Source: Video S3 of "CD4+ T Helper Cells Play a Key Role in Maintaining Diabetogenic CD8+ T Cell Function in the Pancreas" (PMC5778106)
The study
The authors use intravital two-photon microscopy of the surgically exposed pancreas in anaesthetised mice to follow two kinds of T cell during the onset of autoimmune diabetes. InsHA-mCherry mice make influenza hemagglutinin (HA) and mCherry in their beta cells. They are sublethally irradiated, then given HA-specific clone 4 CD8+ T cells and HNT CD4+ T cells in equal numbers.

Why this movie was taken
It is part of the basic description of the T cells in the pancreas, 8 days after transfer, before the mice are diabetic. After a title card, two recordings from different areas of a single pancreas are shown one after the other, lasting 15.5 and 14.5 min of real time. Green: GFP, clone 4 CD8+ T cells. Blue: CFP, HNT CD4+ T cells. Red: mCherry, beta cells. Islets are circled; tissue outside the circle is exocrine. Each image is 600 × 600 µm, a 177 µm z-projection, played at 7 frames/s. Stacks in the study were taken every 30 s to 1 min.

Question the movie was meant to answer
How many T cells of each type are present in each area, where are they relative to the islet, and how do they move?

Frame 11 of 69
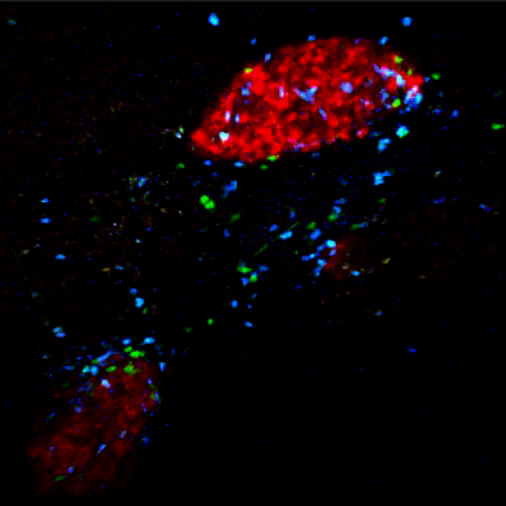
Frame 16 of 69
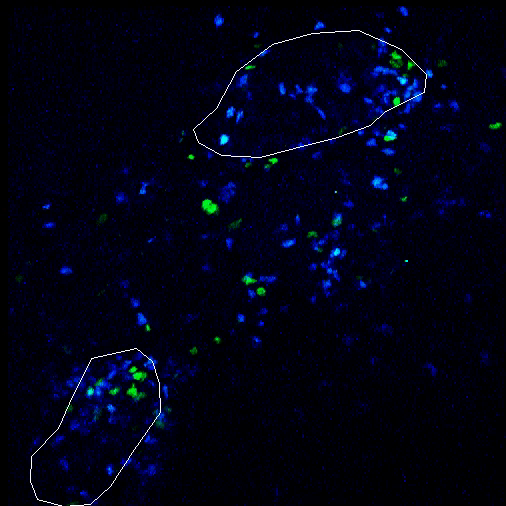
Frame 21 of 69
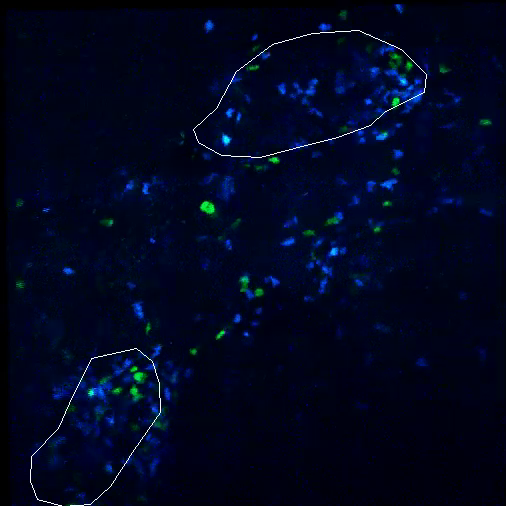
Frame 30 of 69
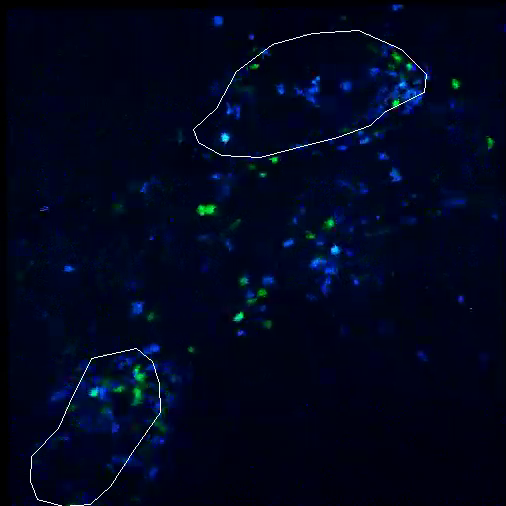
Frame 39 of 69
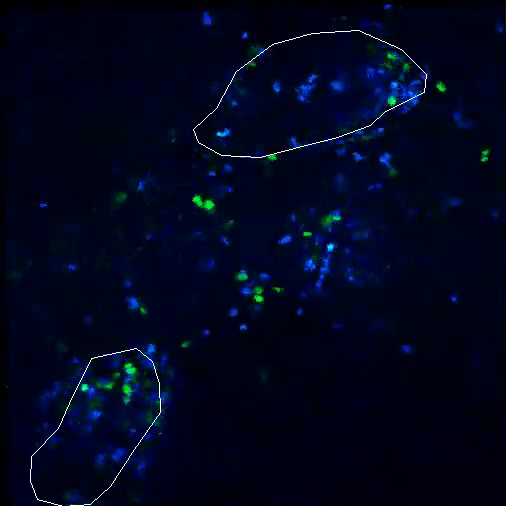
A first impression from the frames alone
The CD4+ to CD8+ ratio, not just T-cell number, changes between areas. Seen: the first area has a clear CD4+ excess; the second, in its opening image, is near parity and its recording looks CD8+-dominated. The areas share one circulation and one equal transfer. The title announces heterogeneity, but a change in composition is more specific than one in amount. Inference: CD8+ cells may accumulate later or divide locally once an islet passes a threshold of attack, with CD4+ cells arriving first. Different depth or display gain could bias the ratio, because CFP is visibly dimmer in the second recording.

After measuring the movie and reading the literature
Heavier infiltrate holds proportionally more killer T cells
In one pair of areas from one mouse pancreas, helper T cells outnumber killer T cells about three to one where attack is mild, but killers outnumber helpers about two to one where it is severe; the paper already reports and plots this shift.

What cannot be tested comes first: there is one pair of areas from one mouse, recorded for 15 minutes, so cause and time order are out of reach, and no other movie repeats the pairing.

What is seen is clear. In the lightly attacked area helper (CD4) cells outnumber killer (CD8) cells about three to one outside the islets; in the heavily attacked area killers outnumber helpers about two to one (3.30 and 0.48; inside islets 3.26 and 0.76). All nine detector settings agree: 2.8-3.6 against 0.38-0.52. The difference lies in CD8 cells, 6.6-8.2 times more numerous in the second area, while CD4 numbers are nearly equal (0.94-1.13-fold).

The first reader's worry that CFP is dimmer in the second recording is not borne out per detected cell, and only extreme thresholds bring the areas together. But display does matter: the still of the second area is near parity while its recording is about one to two, and a quarter of the blue objects in that still also carry red. I could not trace them into the recording because the control matching was at chance. Counts also fall during both recordings.

Other results limit the generalisation. Denser tiles within one field did not have significantly fewer CD4 cells. Video 5 has the low ratio expected of its 'heavily infiltrated' label (0.47), yet by my count its density is nearer the mild area and its CD4 number about half that of either area. This weakens both a simple ratio-follows-number rule and the idea of constant CD4 density. My mild-area ratio exceeds all five mild points in Fig. 1J: an extreme movie, or overcounted CFP.

The finding is already in the source paper. The legend states high and lower CFP/GFP ratios; the Results give 1:1 to 1:2.5 and suggest CD8 influx and/or proliferation; Fig. 1J plots 5 mild and 7 visible severe movies. CD8 dominance in whole pancreas at day 10 (Fig. 4C) is in line. The reader's added idea, CD4 first, is not supported: the authors note both types in lightly infiltrated islets. Whether the ratio reflects stage or place is untested.

What is left is a small unreported detail, the CD8-only difference in this pair, which I rate at 10% as a general rule.

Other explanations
1. Display gain, depth or CFP brightness alone. Against: equal CFP counts, similar per-cell brightness, extreme thresholds needed. For: still and recording of area 2 differ two-fold; depth was not available. As sole cause: 5%.
2. CD4 cells arrive first. Against: the authors note both types in lightly infiltrated islets, suggesting similar timing. No time course here: about 15%.
3. Place rather than stage (lobe, vessel, local recruitment). Not excluded by two areas at one time; Video 5's low ratio at modest density fits it as well. About 30%.
4. CD4 cells hidden among crowded green ones. Against: CFP counts do not fall in area 2. For: compression darkens blue beside green cells. As main cause: 5%.
Rivals 2 and 3 may coexist with the main explanation.

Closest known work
PMC5778106 (source, opened): the nearest; same movie, same observation, ratio plot and influx/proliferation explanation. Differs in not proposing CD4-first arrival. Left over: only the split of this one pair into near-equal CD4 and 7-fold CD8 counts, not stated in the passages read.
PMC2939396 (opened, passages): same transfer model; IL-2 and CD4 help control CD8 arrival, by whole-pancreas flow; no area ratio in passages read.
PMC10163126 (opened, passages): human islets; CD8 main infiltrate and rising, CD8-negative T cells follow a similar pattern; fixed tissue across donors.
PMC8387412 (opened, passages): NOD; both CD4 and CD8 rise in islets with age; no ratio against severity in passages read.
PMC10667927 (opened, passages): NOD time course by flow; no area ratio in passages read.
PMC11999700 (abstract only): human islet sub-states by CD8 activation and lobule differences.

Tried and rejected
Density against CD4 fraction within a recording (gain fixed): not significant in either. Threshold alone reversing the result: only with extreme settings. CFP dimmer in the second recording: not per detected cell. Tracing red-bearing objects from the still into the recording: positive control at chance, so inconclusive. Constant CD4 density: holds in the pair, not in Video 5. Entry, division and depth were not measured. Six literature searches found no closer report than the source.

